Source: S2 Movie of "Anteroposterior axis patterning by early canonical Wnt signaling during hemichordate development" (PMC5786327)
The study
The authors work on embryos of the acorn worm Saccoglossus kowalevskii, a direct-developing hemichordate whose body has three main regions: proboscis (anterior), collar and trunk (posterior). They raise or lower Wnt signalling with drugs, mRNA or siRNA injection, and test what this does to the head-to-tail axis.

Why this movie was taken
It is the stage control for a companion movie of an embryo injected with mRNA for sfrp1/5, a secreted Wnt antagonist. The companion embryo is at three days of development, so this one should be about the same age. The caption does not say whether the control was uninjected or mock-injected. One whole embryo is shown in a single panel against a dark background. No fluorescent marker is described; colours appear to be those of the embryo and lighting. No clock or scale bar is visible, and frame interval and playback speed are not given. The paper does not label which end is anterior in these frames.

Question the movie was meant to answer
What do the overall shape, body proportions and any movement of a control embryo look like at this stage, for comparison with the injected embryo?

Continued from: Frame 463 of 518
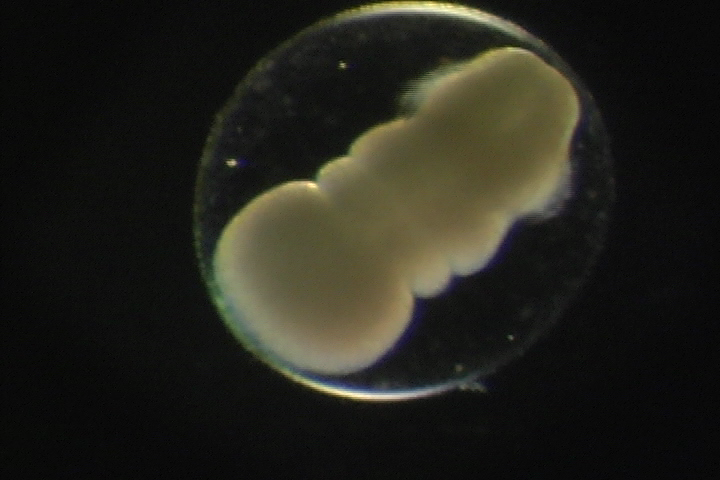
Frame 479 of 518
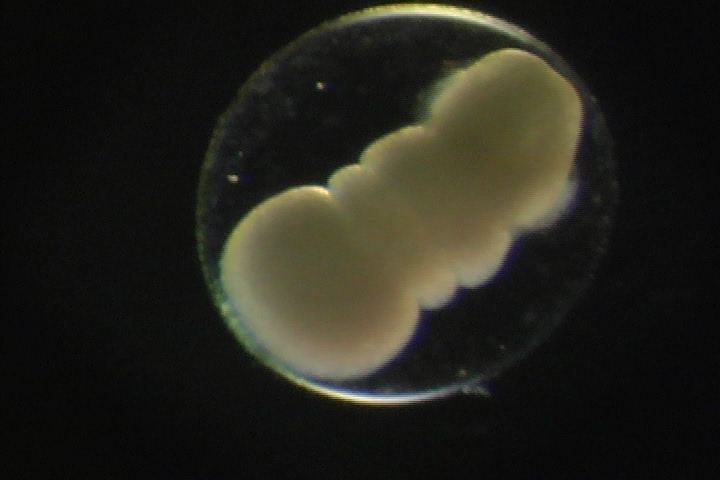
The embryo goes on bowing between two nearly stationary ends as it rolls. Allowing for a small drift of the whole envelope, the proboscis and tail tip hardly move, while the collar and trunk shift steadily toward the trailing flank, as they have since the body passed through straight. A rigid pivot cannot do that. A bent body rolling about its end-to-end axis would, and surface marks sliding across the near face show that it is turning. One-sided shortening of trunk muscle could add to the bow but would not move the marks around the body.

The trunk ahead of the telotroch keeps its width almost unchanged, its two edges shifting together, so nothing here points to a circular squeeze.

The telotroch fringe keeps flickering as its cilia beat. Its return flow persists on both flanks: particles run headward along the envelope, and the bright one beside the proboscis moves more slowly than those behind it. The three regional proportions hold.

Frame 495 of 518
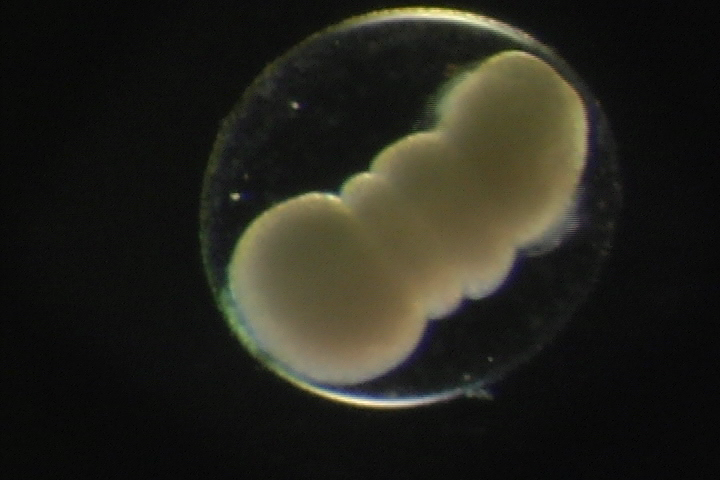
The embryo keeps bowing toward its trailing flank, and the rest of the body now follows a little. Allowing for the envelope's small drift, the collar and the trunk ahead of the telotroch still shift most, while the proboscis and tail end edge the same way. The posterior trunk also rounds out gradually on the trailing flank, where its edge had been straighter. The trunk ahead of the telotroch does not narrow, which again weighs against a progressive squeeze by circular muscle. A bent body rolling slowly, probably under ciliary thrust, explains this best; gentle one-sided muscle shortening remains possible.

The telotroch keeps beating, its trailing-flank fringe alternately spreading and lying closer to the body. Its return flow carries particles headward on both flanks, faster beside the trunk than beside the proboscis, so the current probably weakens with distance from the ciliary band. The three regional proportions hold.

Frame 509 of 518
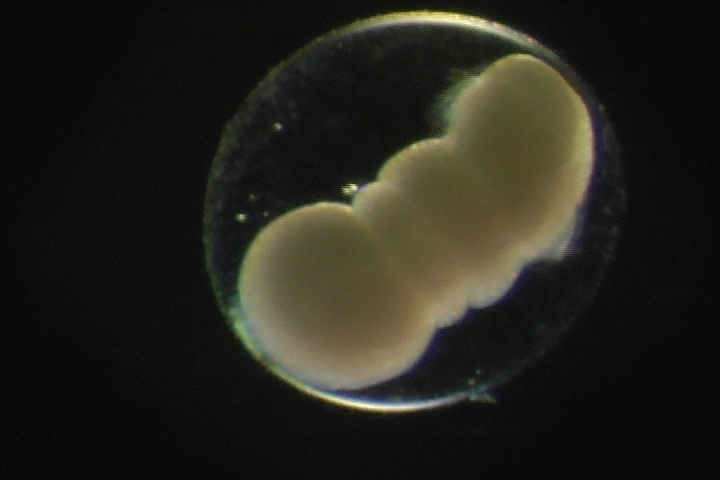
The embryo's collar cilia are still throwing particles off the leading flank. A small bump appears at the collar edge near the proboscis–collar groove, and moments later a bright particle or clump lies free in the fluid beside the collar, smeared as if moving fast. This matches the quick outward leg of the earlier collar eddy, showing that strong local flow persists there, though not yet a complete circuit. The telotroch's fringe keeps flickering and its return flow continues, with particles on both flanks still moving headward along the envelope.

The collar and anterior trunk shift further toward the trailing flank than the proboscis, tail or envelope do. On that flank the collar and trunk bulges flatten and their notches become shallower, while the grooves across the near face become clearer. Together these changes favour a slow roll of a bent body, probably driven by cilia, though one-sided muscle shortening is not excluded. The proboscis, collar and trunk keep their proportions.

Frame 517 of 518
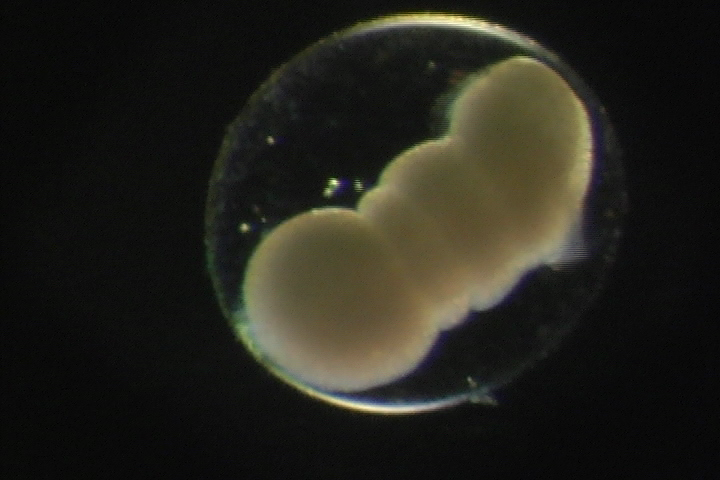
The embryo's collar cilia fling a second particle off the leading flank. The first one, now seen to be a clump of at least two bright bodies, moves quickly away from the collar, then slows and drifts headward in the open fluid. As it slows, a spike appears at the collar edge near the groove and then lies free behind it, smeared by speed. The repeated route supports a persistent local jet slowing into the eddy's outer leg. A particle also appears between the telotroch fringe and the envelope, probably thrown out by its beat, while another continues headward along the envelope.

The proboscis and collar edge slightly further toward the trailing flank than the envelope does, as the roll continues. The body has now passed one full turn: its outline and the faint marks on its surface match those seen about 457 frames earlier. Over the recording, this control keeps its large proboscis, short collar and long trunk with an active telotroch. It turns about its long axis inside an envelope that does not turn, and independent muscle activity remains unproven.

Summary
The embryo is a three-part acorn worm in its envelope, stirring the enclosed fluid with beating cilia. Fringes on the posterior trunk, probably the telotroch, flicker throughout. Particles pass tailward and turn back headward along the envelope (clear by frames 65–123). Smaller eddies turn beside the collar (about frames 50–390), probably driven by local surface cilia, and can pass particles to the telotroch's loop.

The embryo also rolls about its long axis. Faint surface marks slide across the near face in one direction throughout, and the outline and marks recur after about 457 frames, a full turn. The particles differ, so the footage is not simply repeating. Because the body is bent, its profile cycles: nearly straight at frame 1, bowed one way near frame 80, nearly straight near 140 showing another face, bowed the other way most strongly near 300, and straight again near 443. The envelope drifts but does not turn. My notes along the way still weigh muscle bending; it could add to the bow but is not needed to explain it. Real-time speeds are unknown. No growth, change of regional pattern or hatching is visible.

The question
The movie answers it partly. Overall shape is clear: a large rounded proboscis (a little over a third of the body length), a short ring-like collar (about a tenth) and a trunk of about half. These proportions hold although grooves deepen and fade as the body turns. At frame 123 the constrictions look shallow, so a companion embryo should be compared over a whole turn; the sfrp1/5 embryo also changes its view during its movie. Movement is also clear: cilia beat, fluid circulates and the body rolls. That cilia drive the roll is likely but not tested, and muscle activity is unproven. Without scale or timing, size and speed cannot be measured, and this control alone does not show what sfrp1/5 does.

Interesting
1. The embryo behaves like a bent body turning once in about 457 frames. *Saccoglossus kowalevskii* is known to have a kinked trunk at about this age (PMC4514687, PMC4081662), so the bend may be anatomical. Obliquely beating cilia could turn it. I am confident of the roll, less so of its cause. Proboscis cells already contain contractile filaments by about 56 hours (PMC4081662), so muscle relaxants and, separately, ciliary inhibitors should be compared.

2. Collar eddies turn on both flanks, and one speck makes at least four circuits (frames 188–310), taking longer and ranging farther each time. The trailing-flank eddy lasts about 200 frames while the tissue beside it rolls past, so driving cilia probably run all round the collar, separate from the telotroch. I am fairly sure of the eddies, less so of their source. Particles leave the leading-flank groove at frames 50–63 and again at 507–517, one turn apart; one face may hold them, but two events are too few to tell. High-speed imaging with tracer beads, then local removal of collar or telotroch cilia, would test the source.

3. Ciliary flow carries particles around the space inside the envelope and between loops (frame 349), and rolling may add to the stirring. This mixing might help gas exchange or spread hatching enzymes. The transport is clear, but its function is a guess. Oxygen measurements and hatching times with cilia slowed would test it, with controls for drug toxicity.

